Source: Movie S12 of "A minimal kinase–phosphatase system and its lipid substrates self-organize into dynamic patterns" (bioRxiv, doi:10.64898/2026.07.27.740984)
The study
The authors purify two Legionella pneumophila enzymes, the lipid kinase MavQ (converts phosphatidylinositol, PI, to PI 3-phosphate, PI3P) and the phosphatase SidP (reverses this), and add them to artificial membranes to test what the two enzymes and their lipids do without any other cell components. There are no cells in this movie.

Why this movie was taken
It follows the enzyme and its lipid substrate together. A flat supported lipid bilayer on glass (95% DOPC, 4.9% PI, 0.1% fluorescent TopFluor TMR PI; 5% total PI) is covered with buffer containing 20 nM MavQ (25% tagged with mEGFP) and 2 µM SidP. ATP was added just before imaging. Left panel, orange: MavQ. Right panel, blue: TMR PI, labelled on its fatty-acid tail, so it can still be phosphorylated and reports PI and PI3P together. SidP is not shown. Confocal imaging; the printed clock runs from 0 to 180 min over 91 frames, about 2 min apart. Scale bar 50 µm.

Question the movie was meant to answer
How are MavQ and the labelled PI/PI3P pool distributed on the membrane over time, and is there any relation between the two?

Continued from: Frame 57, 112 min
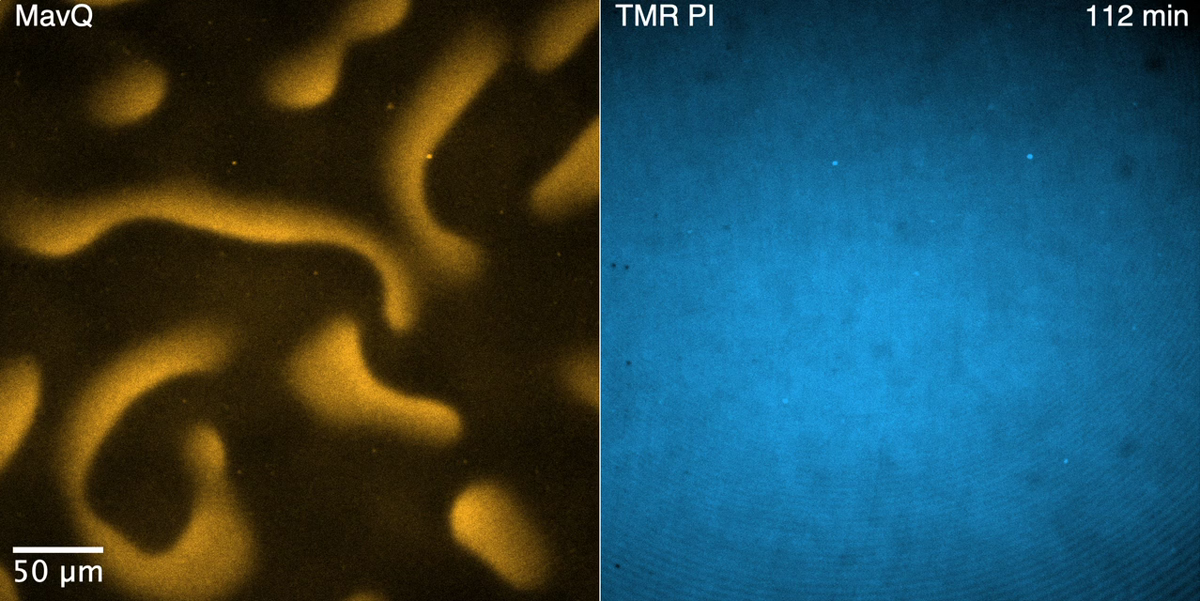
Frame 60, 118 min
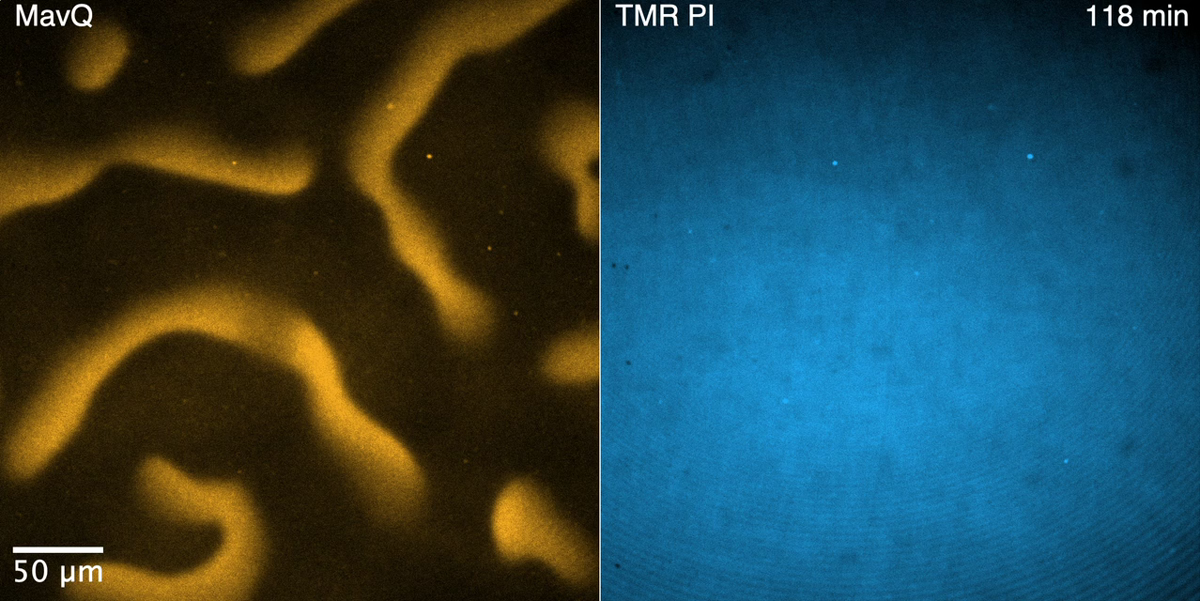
MavQ waves now exchange segments: a brief fusion followed by a cut leaves part of one wave attached to another. The hooked end of the long middle band merges with the upper arc by 114 min. The link back to the band has narrowed by then and is gone by 116, so the hook now extends the arc. Where the two diffuse fronts met, recruitment probably ran out of recovered membrane and SidP-driven loss cut through. The transferred stretch keeps its polarity, with its sharp rear on the opposite side from the arc's, and the joint between them is pinching by 118.

The C breaks at its thinnest part by 114 min. Its freed arc grows at the end, and a diffuse MavQ bridge joins it to the neighbouring patch by 118, another side-by-side joint of opposite polarities. The remaining hook bends further into the membrane it cleared, still without a full turn.

TMR PI, corrected for illumination, shows the same exchange: by 116 min its 2-3% dip runs along the extended arc and is separate from the middle band.

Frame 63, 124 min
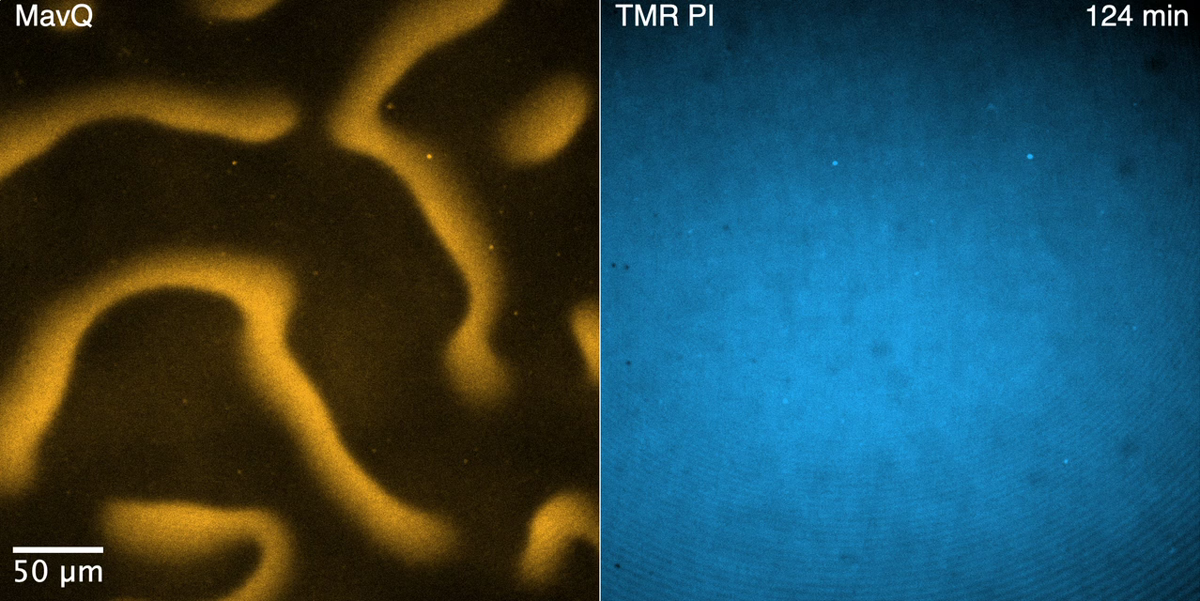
The MavQ bridge between the freed arc and its neighbour has matured into a full wave segment. Dimmer than its flanks at 118 min, it nearly matches them by 120, as expected if recovered membrane keeps recruiting kinase through PI3P. By 124 the bridge has narrowed to a bright neck with sharp edges on opposite sides, the geometry that preceded the break of the earlier S-shaped band. SidP-driven loss is probably closing in from both rears, but the joint still holds. The arc's rear advances at about 4-5 µm/min, and the middle band's at about 5.

The pinching joint noted at 118 min in the upper arc has not broken: it stays continuous while the two halves pull apart in opposite directions. Instead, a new neck is isolating this band's lower tip.

The lower hook's free arm lengthens and sweeps into the membrane it had cleared, so its tip is turning, though no full rotation is visible.

TMR PI, corrected for illumination, is about 2.5% lower along the whole joined band, neck included, so weak lipid depletion accompanies the maturing bridge.

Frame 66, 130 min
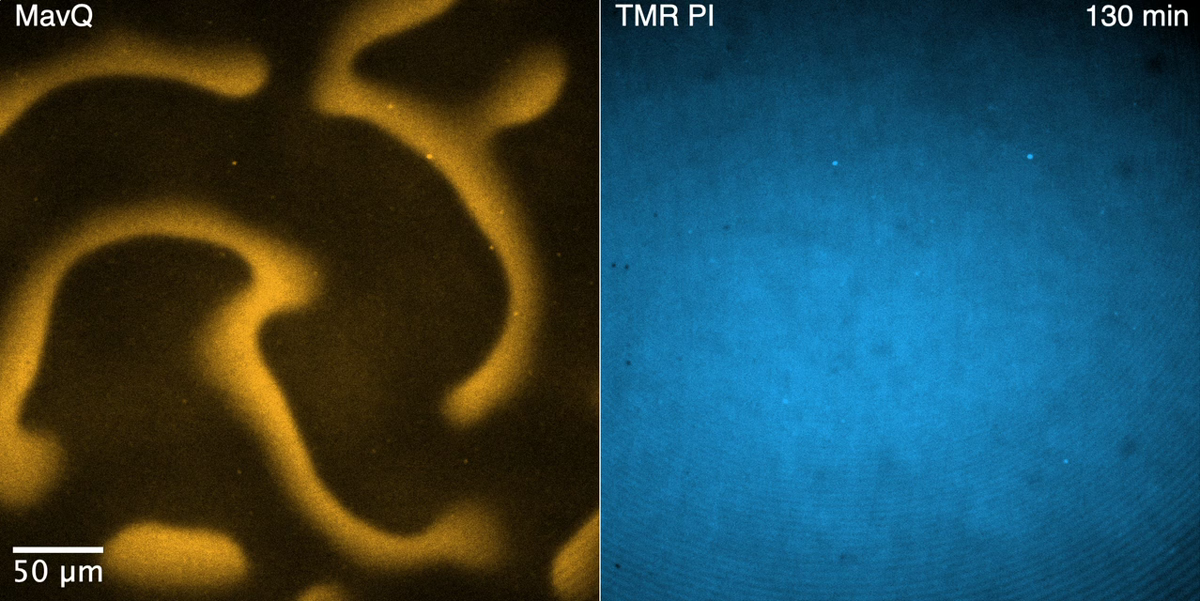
The MavQ joint between the two opposite-moving halves is turning instead of breaking, so the geometry noted at 124 min does not always lead to a cut. Its neck stays bright and about as wide as before, while above it the arc grows a lobe into the membrane behind the lower half, and below it that half bulges into the membrane the arc cleared. Probably each front finds recovered membrane, so kinase recruitment keeps pace with SidP-driven loss, at least for now. The arc's rear still advances at about 5 µm/min.

Likewise, the neck isolating the upper band's lower tip has filled in by 128 min, leaving a smooth arc, so necking is reversible. A neighbouring patch reaches this band's diffuse front and fuses with it by 130.

The lower hook thins at its bend and has broken by 128 min, leaving an isolated bar, so this turning tip has not become a full spiral either. Meanwhile the lower arc's far left end curls into cleared membrane.

TMR PI, corrected for illumination, outlines the turning joint, the upper band and the isolated bar as dips of about 2.5%.

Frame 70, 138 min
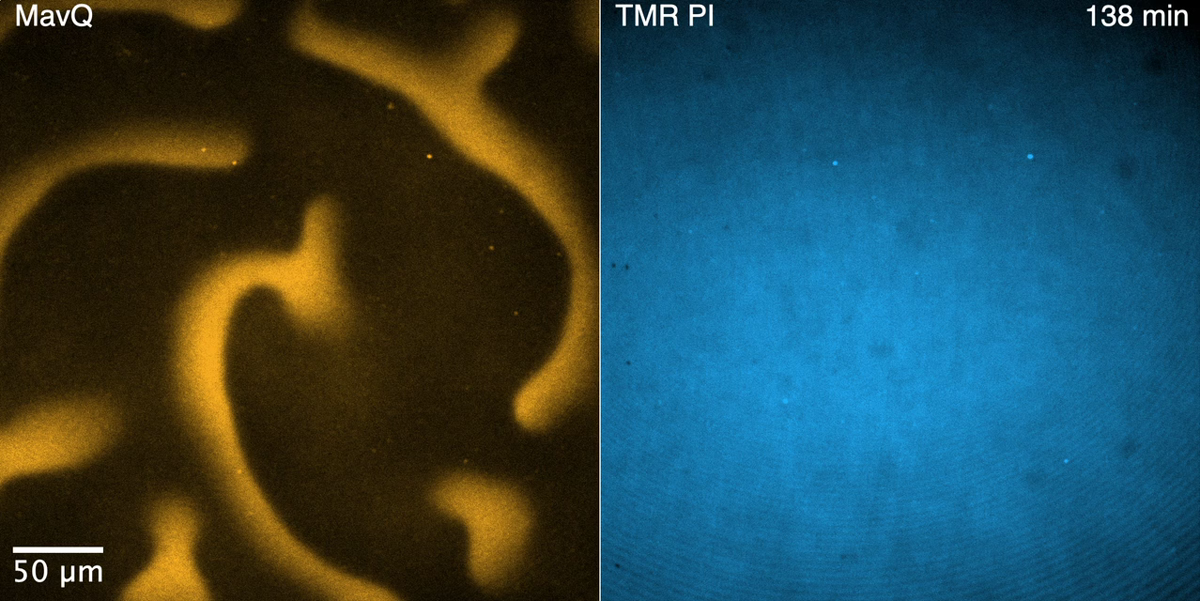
The joint between the oppositely moving MavQ waves survives, but the band breaks just beside it. The arc thins near its right end by 134 min and is severed by 136, leaving an upward stub on the lower half. This qualifies the 130 min note: turning preserved the old neck, but not the connection. As the arc and lobe diverged, recruitment probably failed on the stretched segment, perhaps over incompletely recovered membrane, and SidP-driven loss cut it. The arc still advances at about 5 µm/min. The lobe, now the lower half's tip, swings into membrane that half had cleared; it is turning, with no full rotation visible.

The same band drops its lower right tip by 136 min, leaving a patch with its sharp rear toward the parent. At the bottom edge, a patch extends a narrow lobe upward into membrane it recently left, consistent with renewed recruitment there.

TMR PI, corrected for illumination, shows the cut as well: by 136 min its dip of about 2.5% follows the arc and the lower half as separate shapes.

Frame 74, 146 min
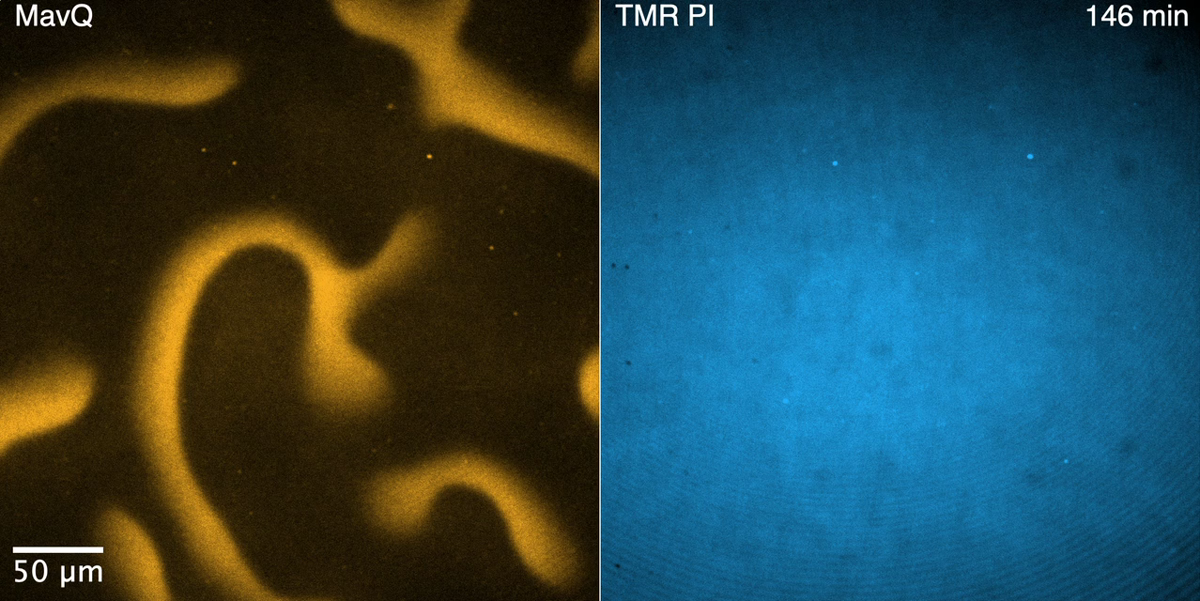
The central MavQ wave is wrapping around the membrane it cleared, forming a horseshoe that is the clearest tip turning yet, though still without a full rotation. Its lobe extends about 35 µm along the open side, so kinase is again loading onto recovered membrane. The left limb and the upper part of the right limb have sharp rears facing the enclosed area and move apart, the left one at about 3 µm/min, somewhat slower than earlier. Below the notch the polarity reverses: the lobe is sharp on its outer side and diffuse toward the opening. The stub has not detached; it swings outward. A dark notch has deepened between stub and lobe, so the shared limb is now a bright neck sharp on both sides. SidP-driven loss probably presses on it from both sides, but it holds.

The lower right patch, probably the shed tip, roughly doubles in length into an arc with its cleared membrane inside, showing that fragments can reseed waves. The upper branched band sprouts a diffuse lobe at its junction.

TMR PI, corrected for illumination, shows the same horseshoe about 2-2.5% dimmer than the membrane it encloses.

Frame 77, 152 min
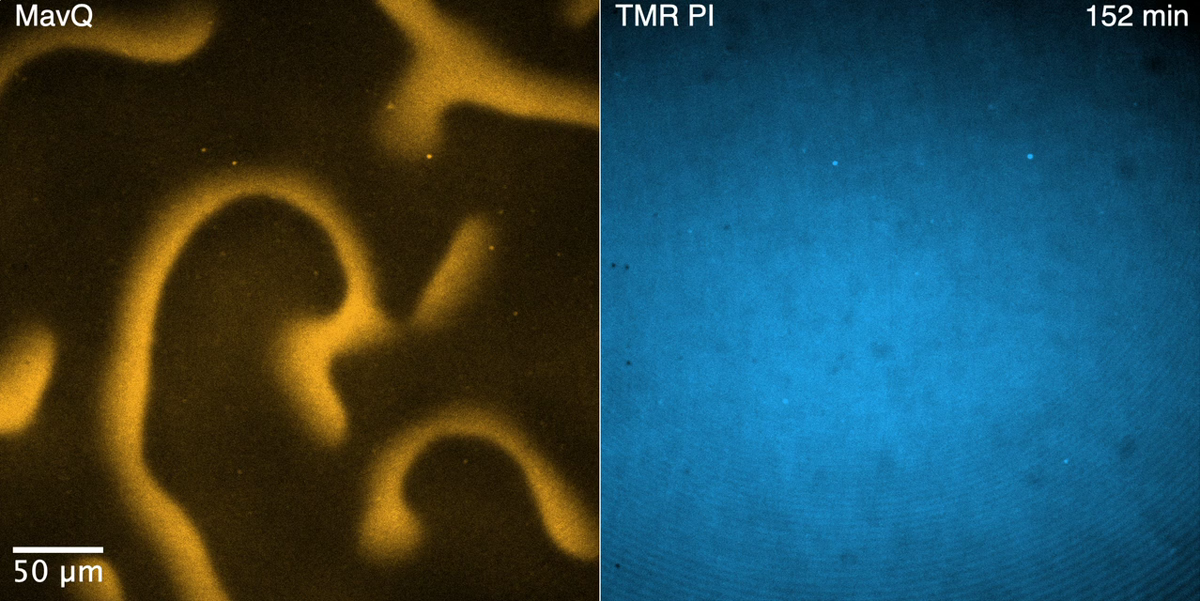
The central MavQ tip is now winding into the membrane its own wave cleared. The lobe spreads into the horseshoe with a diffuse front facing inward and a sharp rear on the outer side, while the arch expands away at about 5 µm/min. Kinase is thus reloading onto membrane that has probably recovered as SidP returned PI3P to PI. The pressed neck has survived and become a bend between opposite-moving segments, still short of a full rotation.

The swinging stub pays for this: its link thins by 150 min and is all but cut by 152, leaving a bar that moves off at 5-6 µm/min. SidP-driven loss probably won on that narrow bridge.

The lower right arc repeats the turn, its left end lengthening and bulging inward, and the lobe on the upper band extends into cleared membrane.

TMR PI, corrected for illumination, carries the arch, the inner lobe and the lower right arc as dips of about 2-2.5%, so the weakly depleted lipid winds inward with MavQ.

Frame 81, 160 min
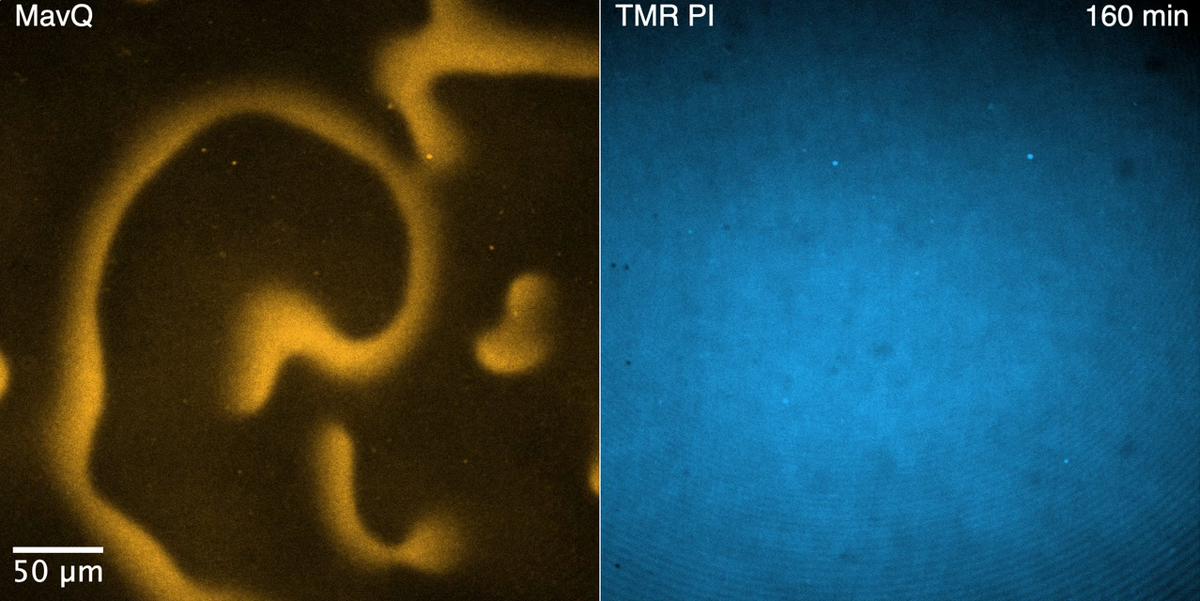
The central MavQ wave is now winding more clearly at its inner end. The free arm swings about 45° clockwise into cleared membrane, with its front diffuse and rear sharp. The bend joining it to the outer limb smooths into a bright S. The arch widens unevenly, its crown advancing at about 6 µm/min and its sides at 3-4. Kinase recruitment is probably keeping pace with SidP-driven loss across this joint, which still links segments of opposite polarity. A full rotation has not been seen.

The lower right arc breaks instead, at its left shoulder by 154 min and its right by 156. Its crown probably advanced onto membrane that the neighbouring wave had only just cleared, so MavQ could not reload fast enough. All three pieces survive at first: the right limb leaves the field, while the crown meets the shed bar, forms a faint bridge by 158 and fuses into one compact patch by 160. The upper band's lobe now nearly touches the arch.

TMR PI, corrected for illumination, shows the S, the arch and the broken pieces as dips of about 2%, so labelled PI/PI3P is slightly depleted under MavQ rather than pooled with it.

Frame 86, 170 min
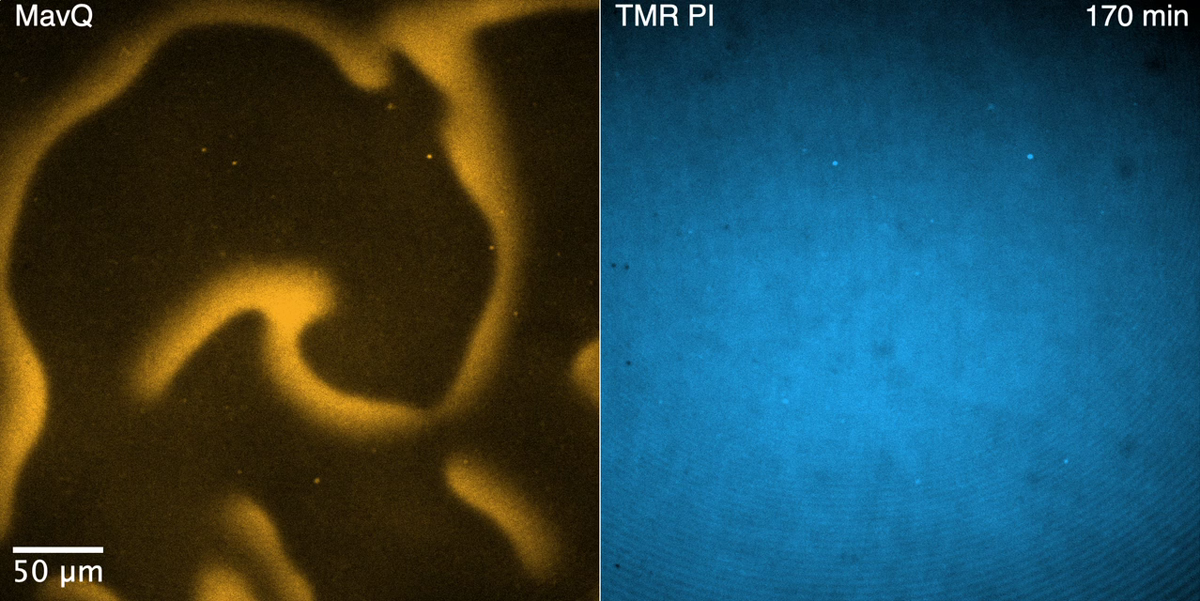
The expanding MavQ arch has swapped partners. Its diffuse front meets the upper band's lobe, and by 162 min the arch is cut beside the contact, leaving its right limb attached to that lobe. Probably neither front had recovered membrane ahead, so SidP-driven loss severed the arch while recruitment sustained the new joint. The transferred limb advances rightward at about 5 µm/min, sharp rear behind, but its lower corner has thinned to a faint neck by 170 min.

The inner arm lengthens by roughly half and swings about 30-40° further clockwise, making about a quarter turn since 152 min; a full rotation is still unseen. From 166 min the bend grows a diffuse lobe into the limb's cleared membrane, probably recovered enough to reload kinase, above a neck sharp on both sides.

The lower broken arc splits by 162 min, and its right piece grows into a bar, so a fragment again reseeds a wave.

TMR PI, corrected for illumination, is still about 2% lower under the cut arch, the transferred limb and the inner arm, following MavQ through the swap.

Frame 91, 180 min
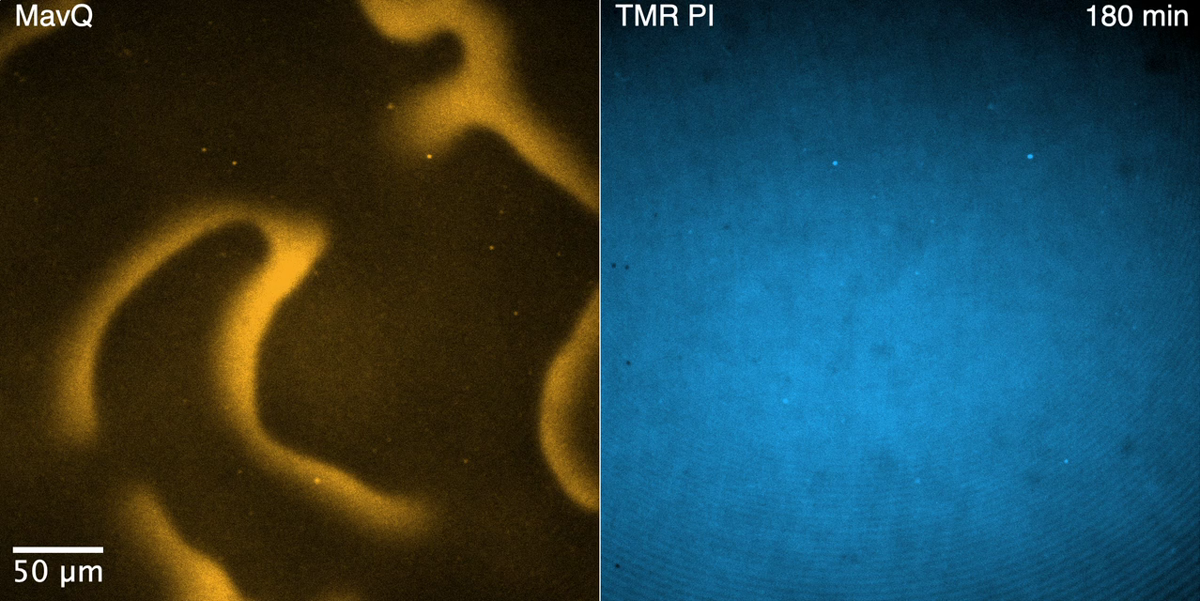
The MavQ waves are still cycling after three hours, so ATP has not run out, although coverage shrinks: dense MavQ covers about 17% of the field at the end, down from about 21% at 170 min, with no loss of density inside the waves. Waves leaving this limited field could account for some of that. The neck at the transferred limb's lower corner is cut by 172 min, and by 174 the limb has joined the nearby bar, so SidP-driven loss and kinase recruitment again reassign a segment.

The clockwise swing noted at 170 min has stopped: the free arm lengthens and bows outward at about 4-5 µm/min while its tip curls downward, and no full rotation was completed. Its partner limb follows at about 3 µm/min into membrane the arm cleared, where PI has probably been restored. The bend's lobe narrows to a point and moves upward. Another diffuse lobe grows from the upper band into the emptied arch.

TMR PI, corrected for illumination, is still about 2% lower under the waves. Across the movie, the labelled PI/PI3P pool is weakly excluded from MavQ-dense membrane; it never visibly pools there, so the PI3P that holds MavQ is probably made and erased in place.

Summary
MavQ uses ATP to make PI3P, and SidP turns it back into PI. If MavQ binds its own product, as earlier work indicates, recruitment feeds on itself while SidP opposes it. MavQ stayed almost off the membrane through 8 min, formed faint patches by 12 min, and polarized from 16 min into travelling waves. Tracking showed that MavQ builds up gradually at the diffuse front and leaves abruptly at the sharp rear. Patches also opened from within (26, 44, 74-78 and 94-96 min), and cleared membrane reloaded MavQ in about 10-15 min, so the membrane recovers. Waves fused and broke from 20 min on; some that met front to front annihilated along the contact (80-86 min). Others shed fragments that regrew, or exchanged segments (112-116, 160-174 min). From 138 min a central wave curled into membrane it had cleared, without completing a rotation. Waves were still moving at 180 min. Two enzymes, a bilayer and ATP therefore suffice for sustained patterning; SidP's role is inferred here, because it was not imaged.

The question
MavQ is nearly absent at 0 min, then self-organizes into travelling patches, bands and arcs. TMR PI looks like an even sheet by eye, but corrected for uneven illumination it carries the same pattern in reverse. From about 14-18 min until 180 min it is about 2-3% dimmer under MavQ than beside it, more so where MavQ is denser (up to about 4%), and the dip moves, joins and breaks with the waves. So there is a relation: the labelled PI/PI3P pool is weakly excluded from MavQ-dense membrane. It is not concentrated there. Companion movies help explain this. TMR PC, which is not a substrate, dips similarly in its early waves, pointing to general displacement by crowded protein, as MinDE waves displace unrelated membrane-bound molecules [PMC6158289]. A PI3P probe is instead enriched under MavQ, so PI3P is probably made and erased in place. At 1% PI, TMR PI brightens by several percent under MavQ, so simple dimming of the dye by MavQ is unlikely and substrate can be gathered when it is scarce. TMR PI alone cannot distinguish PI from PI3P, and the exact size of the dip depends on display scaling. Saturation and an early overall drop limit the first frames.

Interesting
1. MavQ loads gradually but leaves abruptly, and patches empty first inside. In a companion movie, labelled SidP is richer relative to MavQ at the rear than at the front, which fits delayed removal. The profile is clear; the cause is likely but unproven. Test: image SidP, a PI3P probe and MavQ together, and vary SidP dose.

2. Segments moving in opposite directions can stay joined, and curling tips usually shed fragments instead of forming spirals. Local recovery may decide between cutting and turning. I am confident of the events, less of the explanation. Test: tracking in larger fields, with different MavQ:SidP ratios, compared with a reaction-diffusion model.

3. Waves slow as they become denser and fewer. The field-wide average rear advance falls from about 5.5 µm/min at 16-36 min to about 2.7 by 116-155 min, then recovers slightly to about 3.1, while MavQ density in the waves rises by about 60% from 24 to 140 min. Dense-MavQ coverage peaks near 25% of the field at about 120 min and falls to 17%. The slowing is solid on average, although some isolated fragments and arch crowns still reached 5-6 µm/min; falling ATP, enzyme loss or denser MavQ could cause it. Test: add ATP regeneration or fresh ATP, and track all waves.

